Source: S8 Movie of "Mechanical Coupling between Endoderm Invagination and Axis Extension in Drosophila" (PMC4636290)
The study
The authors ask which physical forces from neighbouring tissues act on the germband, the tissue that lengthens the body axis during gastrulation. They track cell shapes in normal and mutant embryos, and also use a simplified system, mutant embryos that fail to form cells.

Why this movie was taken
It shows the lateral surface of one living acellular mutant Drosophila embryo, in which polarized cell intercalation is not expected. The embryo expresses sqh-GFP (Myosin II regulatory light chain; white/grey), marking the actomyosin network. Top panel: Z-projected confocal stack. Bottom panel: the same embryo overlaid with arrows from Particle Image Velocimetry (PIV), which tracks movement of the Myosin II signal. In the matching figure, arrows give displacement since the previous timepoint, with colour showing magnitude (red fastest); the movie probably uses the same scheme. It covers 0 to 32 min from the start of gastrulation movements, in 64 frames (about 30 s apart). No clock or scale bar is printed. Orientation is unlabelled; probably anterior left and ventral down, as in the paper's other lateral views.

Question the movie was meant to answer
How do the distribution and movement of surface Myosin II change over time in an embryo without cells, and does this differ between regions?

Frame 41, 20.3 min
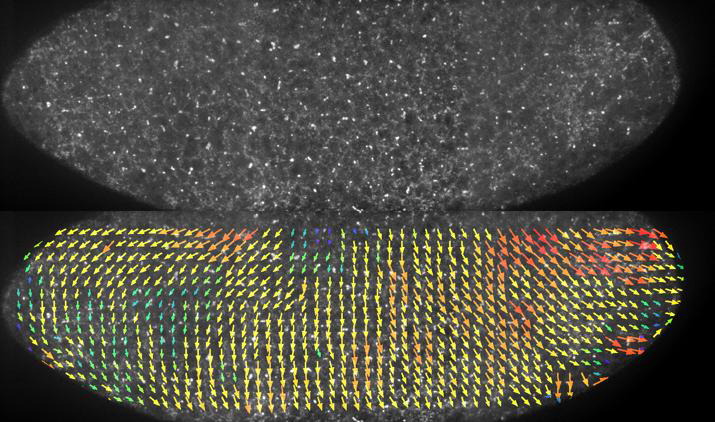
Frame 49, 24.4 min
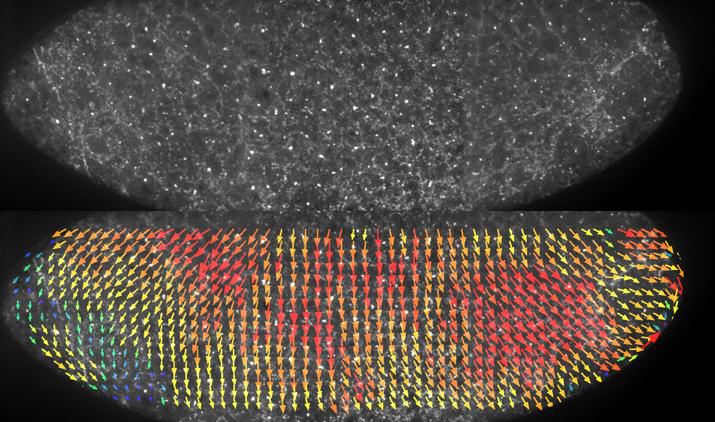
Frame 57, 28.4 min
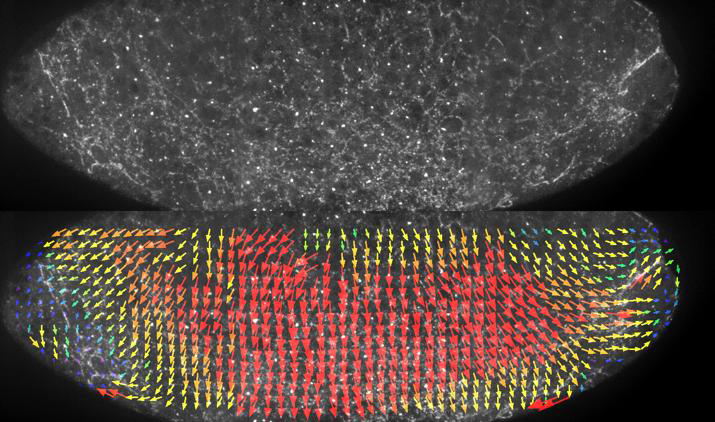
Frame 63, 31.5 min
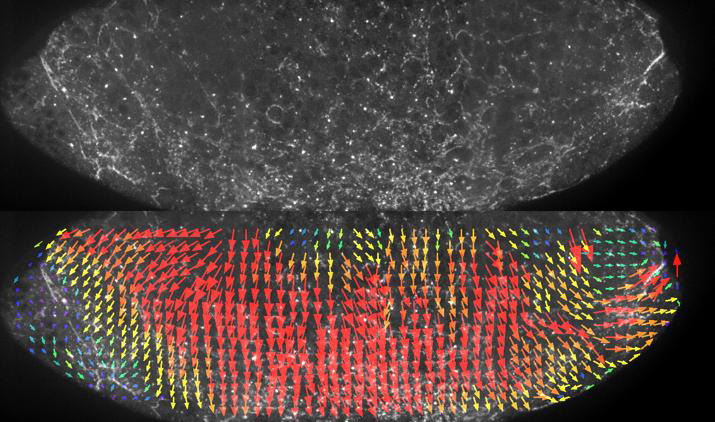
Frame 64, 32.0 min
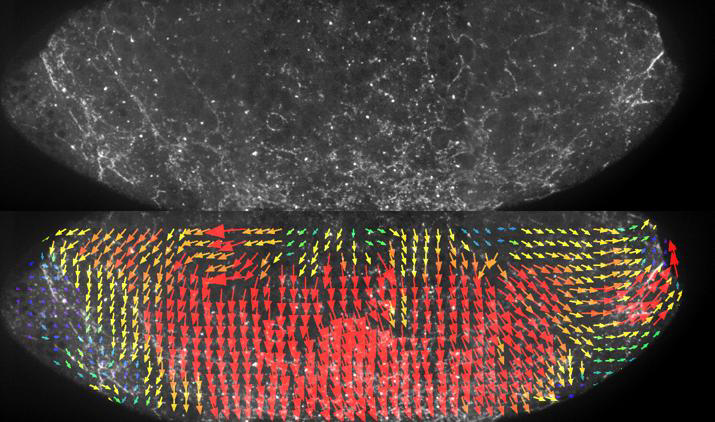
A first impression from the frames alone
A sharp Myosin II line separates fast trunk cortex from a nearly static, dim anterior cap. Seen: a faint strand at about 23.4-24.4 min becomes a long, nearly continuous line by 28.4-32.0 min. Dorsal-anterior cortex streams toward it, while the cap beyond it dims and barely moves, and the embryo outline bends slightly where the line meets it. Known: the anterior midgut primordium lies near this end in normal embryos, but organised anterior Myosin II lines are not predicted by the background. Inference: the line could be a contractile cable or partial purse-string, a shallow fold, or a jammed boundary where flowing cortex meets stiff or anchored cortex. If contractile, it would be a pulling source separate from the posterior and ventral ones and would form without cell edges.

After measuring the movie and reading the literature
Myosin line where front-end surface flow stops
In one fly embryo that failed to make cells, flowing surface Myosin gathers into a long oblique line near the presumed front end, where movement across the line fades to almost nothing and the surface is squeezed across the line rather than shortened along it.

The deciding tests cannot be run here: there are no z-sections, no cut at this line, no terminal mutant and no second acellular embryo. Everything below is one line in one embryo, with anterior taken as left.

In this cell-less embryo surface Myosin flows not only ventrally and posteriorly, as the paper says, but also toward the anterior end, where an oblique line about 85 um long gathers. It outranks all 7 parallel control paths in 18 of 18 frames tested from 44 to 64, but also did so at frames 17 and 25, when bright spots lie there; it passes its own early maximum only from about frame 46. Aligned texture is clear from about frame 54. The cap beyond dims while the line's band brightens, so bleaching is not the cause. The outline bends in by up to 8 um, but most of that is lost at a lower threshold.

The first reading needs correcting. The boundary is graded: speed toward the line falls from about 5 um/min to zero over 40-65 um. The cap is not static: it drifts at 2.1-2.5 um/min, mostly along the line. It approached the line in 6 of 8 frame pairs at frames 38-46, but only 3 of 8 late.

The cortex is compressed across the line in 34 of 34 frame pairs, 16 of 16 before frame 46, and shortens along it in only 8 of 34. Convergence is enough to account for the Myosin gain. Away from the line, late texture also lies perpendicular to the local squeeze: 28 of 35 strongly compressed boxes against 15.6 expected, while a negative control using early texture gives 14 of 35. This favours flow compression turning the network, as reported in the C. elegans cortex (PMC5117871), over a purse-string.

Two results go against a purely passive account. Alignment strength does not follow compression in interior boxes (rho 0.16, p=0.17), and the neighbouring belt, compressed in 33 of 34 pairs, stays poorly aligned. Something further, perhaps a crease, anchoring or local contraction, may sharpen the line. What stops the flow, and whether the line is under tension, is untested.

The passages I read do not mention the anterior line; Fig 6 and S6 Fig show only the posterior, and the paper's 'anterior' cuts were near mid-embryo. The earlier acellular paper could not be opened. I score this as a new case of a known kind. Cross-sections and paired cuts in several acellular embryos, with and without torso-like, would decide.

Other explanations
1. Shallow fold or crease at the line (about 50% as co-existing; 15-20% as the main cause). For: indentation up to 8 um; a posterior incipient invagination in section (Fig 6C); it would explain why the line is more distinct than its equally compressed neighbour belt. Against: indentation nearly vanishes at a lower threshold. Needs z-sections; cannot be run.

2. Active contraction of an anterior endoderm-like domain, or local cable assembly (about 25% as contributor). For: cap moved toward the line in 6 of 8 pairs at frames 38-46; line more coherent than the compressed belt. Against: only 3 of 8 late pairs; cap contribution at most 1 um/min v. up to 5 from the trunk; no Myosin gain beyond advection.

3. Purse-string shortening along its length (about 5%). Against: shortening in only 8 of 34 pairs. Tension without shortening remains possible.

4. Projection, stack depth or tilt (about 10%). For: the cap is the lowest part of the imaged surface in the model, 35-50 um above mid-plane at 10-20 um beyond the line, and stacks were 20-65 um deep, so some dimming may be optical. Against: view unchanged; compression far above modelled foreshortening.

5. Image brightness seams: excluded by position and angle.

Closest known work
Nearest opened: PMC5117871 (passages). C. elegans zygote: cortical flow compresses the actomyosin gel and aligns filaments into a furrow, in pseudocleavage without a local rise of myosin or active RhoA. Same proposed mechanism; differs in organism and in measuring filaments directly. What is left as new: the site, an anterior end-point of flow in one acellular fly embryo.

PMC4636290 (source, passages opened): same embryo; concentration, cable-like strands and flow at the posterior. Nothing found on the anterior.

PMC4846315, PMC5843464, PMC7054018 and PMC11081494 (all opened, passages): cellularised gastrulation mechanics, flow, reviews of invagination, germband cables. None of the passages returned describes an acellular anterior line.

Not opened: the earlier acellular-embryo paper (source ref 46). I tried PMC4111109 from memory and it is not in the open collection; it is the likeliest place for an earlier sighting.

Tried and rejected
- Sharp slip boundary: rejected. Static cap: rejected.
- Shortening purse-string: not supported, 8 of 34 frame pairs.
- Late two-sided convergence: my median fields suggested it, but per-pair counts did not (3 of 8); withdrawn for late frames.
- My first draft put coherence at frames 47-50 and ridge strength 14.4 as baseline; both corrected, since earlier frames reach 17.5 and coherence is clear only from about frame 54.
- First draft used parallel strands in the belt as support; weakened, since belt coherence stays 0.01-0.07.
- Compression sets alignment strength: not supported in interior boxes.
- Bleaching: rejected. Tilt alone: rejected by an ellipsoid model that assumes embryo depth equals width.
- Posterior comparison: normal strain -0.083+-0.018, along-line -0.030+-0.025 at frames 58-64, noisy, and near zero or positive early; it cannot separate active from passive lines.
- A check crashed after giving grid pitch (rerun); a check stopped early (replaced).
- S7 fog and S3 wild-type slice: no acellular embryo or Myosin label; cannot test the claim.

